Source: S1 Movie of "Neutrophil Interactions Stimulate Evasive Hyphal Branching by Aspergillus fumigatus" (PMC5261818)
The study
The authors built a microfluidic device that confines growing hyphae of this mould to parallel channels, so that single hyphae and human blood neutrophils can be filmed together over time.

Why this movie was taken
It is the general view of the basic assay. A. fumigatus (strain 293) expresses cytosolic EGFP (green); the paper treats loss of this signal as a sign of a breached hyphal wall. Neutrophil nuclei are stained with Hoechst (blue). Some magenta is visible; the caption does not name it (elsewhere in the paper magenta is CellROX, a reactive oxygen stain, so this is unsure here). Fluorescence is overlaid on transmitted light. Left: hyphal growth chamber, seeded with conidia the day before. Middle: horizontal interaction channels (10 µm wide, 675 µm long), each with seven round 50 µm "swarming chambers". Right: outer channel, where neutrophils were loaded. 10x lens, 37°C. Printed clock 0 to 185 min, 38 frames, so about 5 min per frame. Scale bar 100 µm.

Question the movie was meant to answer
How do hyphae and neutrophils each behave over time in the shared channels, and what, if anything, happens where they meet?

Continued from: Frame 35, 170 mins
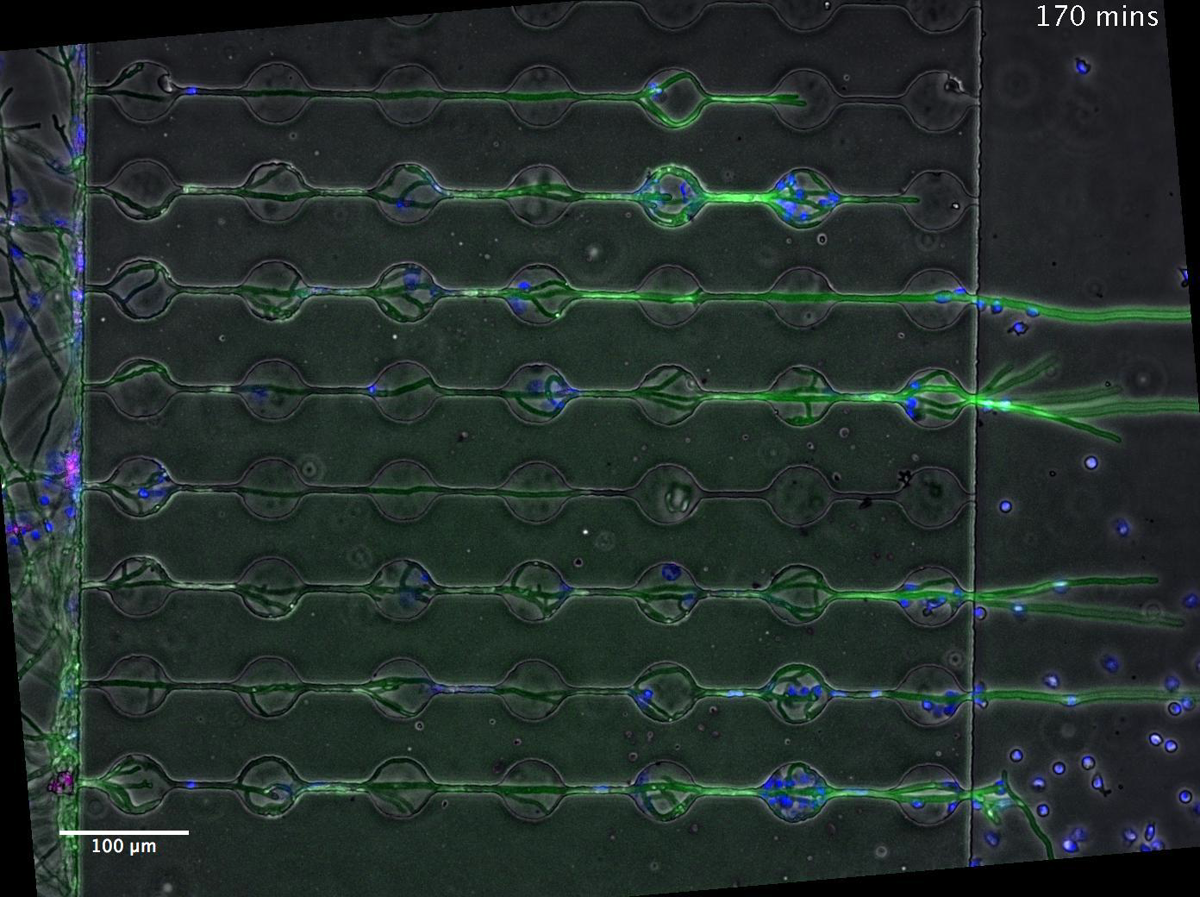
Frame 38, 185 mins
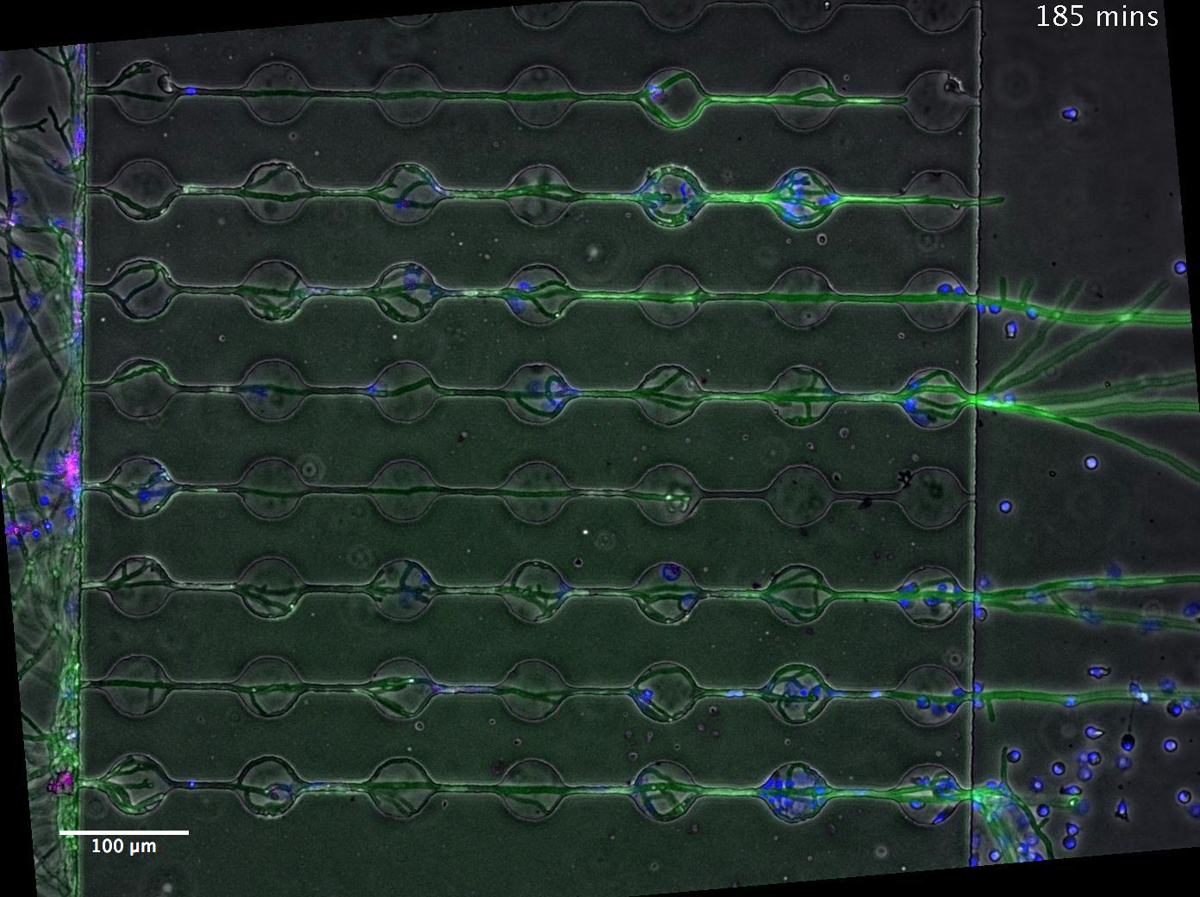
The fungus is now through the neutrophil barrier in most channels. The hypha second from the top, which left the sixth-chamber cluster, enters the outer channel at 4-5 µm/min. With no neutrophil at its tip, the hypha once held in the first chamber reaches the fifth at a similar rate.

Outside, flank contact leaves elongation intact but may redirect growth sideways. From about 175 min the third hypha from the top sprouts short side branches beside its neutrophils, and the hypha second from the bottom buds one at its crowded exit that lengthens to about 20 µm. Local loss of polarity or wall stress could open new secretion sites. Normal subapical branching also fits: the top hypha forked in the sixth chamber without a visible neutrophil there.

More neutrophils gather at the lowest tuft, which still adds branches. Within both sixth-chamber clusters, several nuclei are now spread and blurred, so some attackers may be dying where they gathered. EGFP persists along the escaping hyphae. Neutrophils have accumulated and hyphae have branched around them, but there is neither widespread wall breach nor lasting containment.

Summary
*A. fumigatus* invades by secreting new wall at its tips, while neutrophils crawl through the same channels and attack from outside. At 0 min, hyphae occupied six channels and none clearly touched a neutrophil there. By 25 min, neutrophils sat on four channel hyphae, three with a cell at the tip. Over 50-100 min, tips met head-on usually slowed or stopped, often for 10-25 min, while unopposed tips or those touched only along the flank grew about 4-7 µm/min. Contact probably disturbs polarised secretion at the apex; continued turgor and vesicle supply would then let new apices form. Branches curved around the neutrophils and growth resumed. From about 110 min, neutrophils clustered at two tips, reaching ten or more cells in the lowest channel by 145 min, yet hyphae left both clusters. From about 120 min, the nuclei of some neutrophils spread and dimmed. By 185 min, six of the eight fully visible channels had hyphae in the outer channel, the fastest tips having reached about 8 µm/min. EGFP mostly persisted, so walls largely appeared to hold; one first-chamber branch lost it at 135 min as its attached neutrophil's nucleus vanished.

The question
Partly answered. The behaviour is clear: hyphae elongate at their tips, neutrophils crawl and accumulate on them, and head-on contact is typically followed by stalling, then branching and escape. The top channel is the cleanest case: an unopposed apex stopped at about 135 min on meeting a neutrophil, forked by 145, left the fifth chamber by 160 and neared the seventh by 185. Causation is less certain. Some hyphae branched without visible contact, and this movie has no neutrophil-free control. In the paper's obstacle movie (S4), with no neutrophils visible, a tip that ran into a crescent-shaped trap branched within about 10-15 min and its branches curved around the chamber in the same way, so mechanical blockage alone can produce this pattern. Killing is at most local: the one branch that lost EGFP is a candidate breach, not a proven one. Chemotaxis is unproven, and EGFP elsewhere was confounded by imaging shifts.

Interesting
1. Site and confinement of contact seem to matter. Flank contact rarely slowed tips, and one apex outgrew its neutrophil in the outer channel (150-155 min). In *Neurospora* the Spitzenkörper disappears when a tip hits a wall nearly head-on (PMC6613077); a neutrophil wedged in a channel may do the same. Moderately sure about site, less about confinement. Test: image a labelled polarity marker in channels of different widths, with neutrophils or inert beads as the plug.

2. Some neutrophils undergo abrupt nuclear spreading: in one second chamber at 120 min, in third chambers at about 130 and 155, and in a rounded cell at 140-160. In several the nucleus enlarged by roughly half while peak Hoechst fell and total signal at first held, and nearby nuclei stayed compact, which argues against defocus. NET formation passes through such chromatin swelling (PMC6138659), but other deaths fit. The nucleus that vanished at 135 min, with EGFP loss and weak Hoechst gain in the adjoining branch, may be the end point. Moderate confidence in nuclear change, low in traps. Test: Sytox and citrullinated histone staining, with PAD4 or elastase inhibition.

3. Magenta appears among crowded neutrophils at the growth-chamber wall from about 115-120 min and rises until 185, with little in the channels. The initial magenta clump jumped at 115 together with the EGFP background, so imaging changed then; but the clump changed little afterwards while the crowd kept brightening, so some of the rise is probably real. If it is CellROX, oxidant stress may accompany crowding or cell death. Low to moderate confidence. Test: fixed exposure, NADPH oxidase inhibition, and scoring branching after contact.

